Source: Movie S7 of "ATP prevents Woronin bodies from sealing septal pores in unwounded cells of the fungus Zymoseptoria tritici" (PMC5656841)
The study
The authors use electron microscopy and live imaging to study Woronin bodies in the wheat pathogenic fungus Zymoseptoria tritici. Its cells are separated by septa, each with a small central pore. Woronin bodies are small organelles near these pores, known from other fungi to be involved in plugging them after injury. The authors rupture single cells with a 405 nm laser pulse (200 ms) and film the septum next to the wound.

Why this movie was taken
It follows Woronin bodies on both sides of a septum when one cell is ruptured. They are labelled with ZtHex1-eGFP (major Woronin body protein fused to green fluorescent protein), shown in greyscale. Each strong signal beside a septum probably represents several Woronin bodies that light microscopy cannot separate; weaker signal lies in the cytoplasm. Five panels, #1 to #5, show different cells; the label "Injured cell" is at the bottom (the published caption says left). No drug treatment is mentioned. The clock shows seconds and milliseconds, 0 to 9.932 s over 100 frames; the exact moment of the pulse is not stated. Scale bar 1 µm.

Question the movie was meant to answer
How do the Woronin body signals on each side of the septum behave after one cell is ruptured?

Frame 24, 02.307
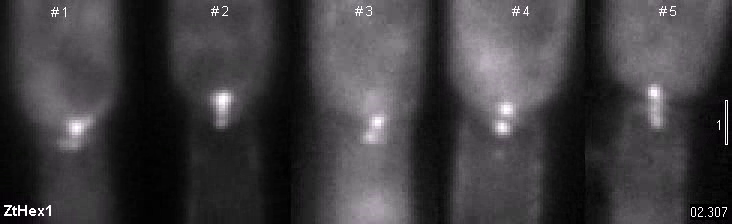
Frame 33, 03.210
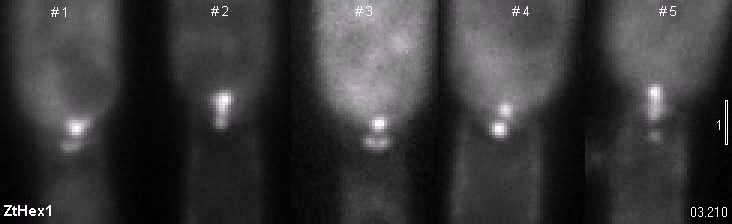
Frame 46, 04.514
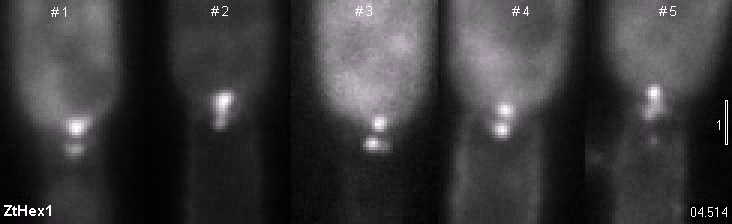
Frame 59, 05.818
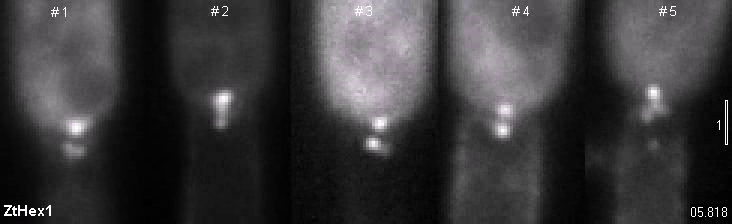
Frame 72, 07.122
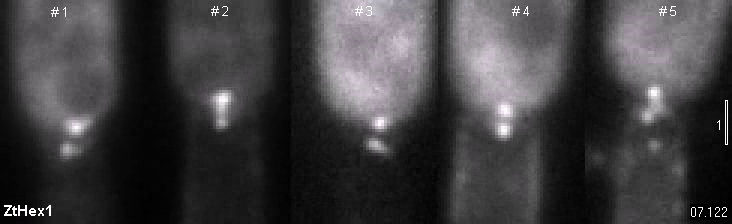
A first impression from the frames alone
Injured-side Woronin bodies remain in the emptied cell but slowly back away from the septum. After collapse the neighbour's cluster stands still, while the gap to the injured-side cluster grows over seconds, from about 0.37 to 0.5 µm in #3 with a similar final distance in #1. During this time the group spreads, splits and regathers sideways. A burst cell should have little means of powered transport, so a stretching passive tether, retracting membrane or a trace of outflow are candidates. Elastic tethers are known in other ascomycetes. A tether that survives rupture and then lengthens is not explained by the background.

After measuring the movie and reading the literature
Plug organelles in some burst cells drift outward
In 3 of 8 burst fungal cells that could be measured, the small plug organelles on the burst side stayed near the cross-wall but slid about a tenth of a micrometre further away over several seconds; the cause was not tested.

The cause of this drift cannot be settled here: no tether mutant, fixed wounded cells, 3D tracking or membrane label in #1 and #3 exists among these movies, and the one test of cause I could run came out mixed.

When a Zymoseptoria cell bursts, the septum bends towards it and a Woronin body plugs the pore. The first reader saw the bodies left on the burst side stay, but back away. In #1 and #3 this is real: the gap to the surviving cell's signal grows by about 95 and 111 nm from frame 26 to 100, while the surviving-side signal is still and the raw maxima shift. The group spreads and regathers, and both of its lobes move outward. The size needs caution: a simpler fit invents up to 0.1 um of growth as the cell darkens, and the corrected fit was validated only on a background of its own shape.

It is not general. Of 8 septa measured, 3 grow by 95 nm or more (#1, #3, S6), 3 change little (#2, #4, #5), and 2 shrink (both in S9).

I proposed that outflow and collapse carry the bodies outward. In S6 and #1 most growth does occur while the cell is emptying. But in #3 more than half comes after emptying is nearly complete, in #1 further emptying brings almost no growth, and both S9 cells empty fully while their gaps shrink. Emptying is therefore not sufficient, and I hold passive displacement at about 45%, for #1 and S6 only. Tether creep, peeling membrane, or turning of a cluster of several bodies remain open. In S6 the membrane edge follows the body, but band width and gap do not co-vary significantly after detrending.

The core is already in the source paper. Figure 2f's legend says bodies in the wounded cell remain stationary or move slightly away while the cytoplasm bleeds out, with images that look like #5 of this movie. The Movie S7 legend names a flexible linker. Figures 1 and 3 add no outward track. Elastic tethering is older: Ng and colleagues describe bodies recoiling after laser tweezers pull them. So a surviving flexible link is the authors' own reading, and its lengthening is not shown.

What is left is a time course in three septa. Worth a note, not a discovery. Many tracked septa with a membrane label and unscaled intensities, in wild type and a Lah mutant, would decide it.

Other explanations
1. Lengthening of a flexible tether, or creep (about 20%). For: authors name a flexible linker; slow growth in #3 after emptying. Against: no tether label or mutant; cannot be told from membrane movement.
2. Rotation, tilt, regrouping or defocus of a multi-body cluster (about 20%, likely contributes). For: lobes split and merge; three to four bodies per side are spread round the pore in 3D (Figure 1c). Against: both lobes move outward in #1 and #3. Not excluded from one focal plane.
3. Fit or display bias (about 10% as the whole effect). For: up to 0.1 um in my first method. Against: about 0.1 um remains with the step fit; raw maxima move 8-9 px.
4. Small membrane balloon (about 5%). For: balloons in S8 and S10, and a small loop on the dead side of a plugged pore in Figure 1d. Against: no ring in #1 or #3.
5. Motor transport: unlikely, not tested here; the paper's inhibitor tests concern plugging.

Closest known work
Nearest, opened: PMC5656841 (source). Same movie; already reports retention, slight outward movement and a flexible linker. Left as new: only the seconds-long time course in 3 of 8 septa.
PMC5745230 (opened): review by overlapping authors; injured-side WBs remain associated; titin-like Lah action called speculative; no outward drift in the part read.
PMC2690989 (opened, keyword passages; Ng 2009): Leashin tether; cites laser-tweezer work in which pulled WBs recoil to the septum. Same: elastic attachment. Differs: imposed pull, inward recoil. The cited Berns 1992 was not opened.
PMC5345055 (opened, little returned): Lah positions WBs at the A. fumigatus pore (abstract); no injured-side kinetics seen.
PMC9882315 (abstract opening only): moving WBs on endosomes; different process.

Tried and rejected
Flat-background fit magnitudes dropped after the synthetic test, and with them the saturating-versus-linear fits. Centroids kept as cross-check only. Drift rejected: upper signal still. No zero-difference repeated frames. My earlier idea that emptying separates growing from stable gaps was weakened by S9, where two fully emptied cells show shrinking gaps. Membrane edge as a frame-by-frame driver in S6 not supported after detrending.

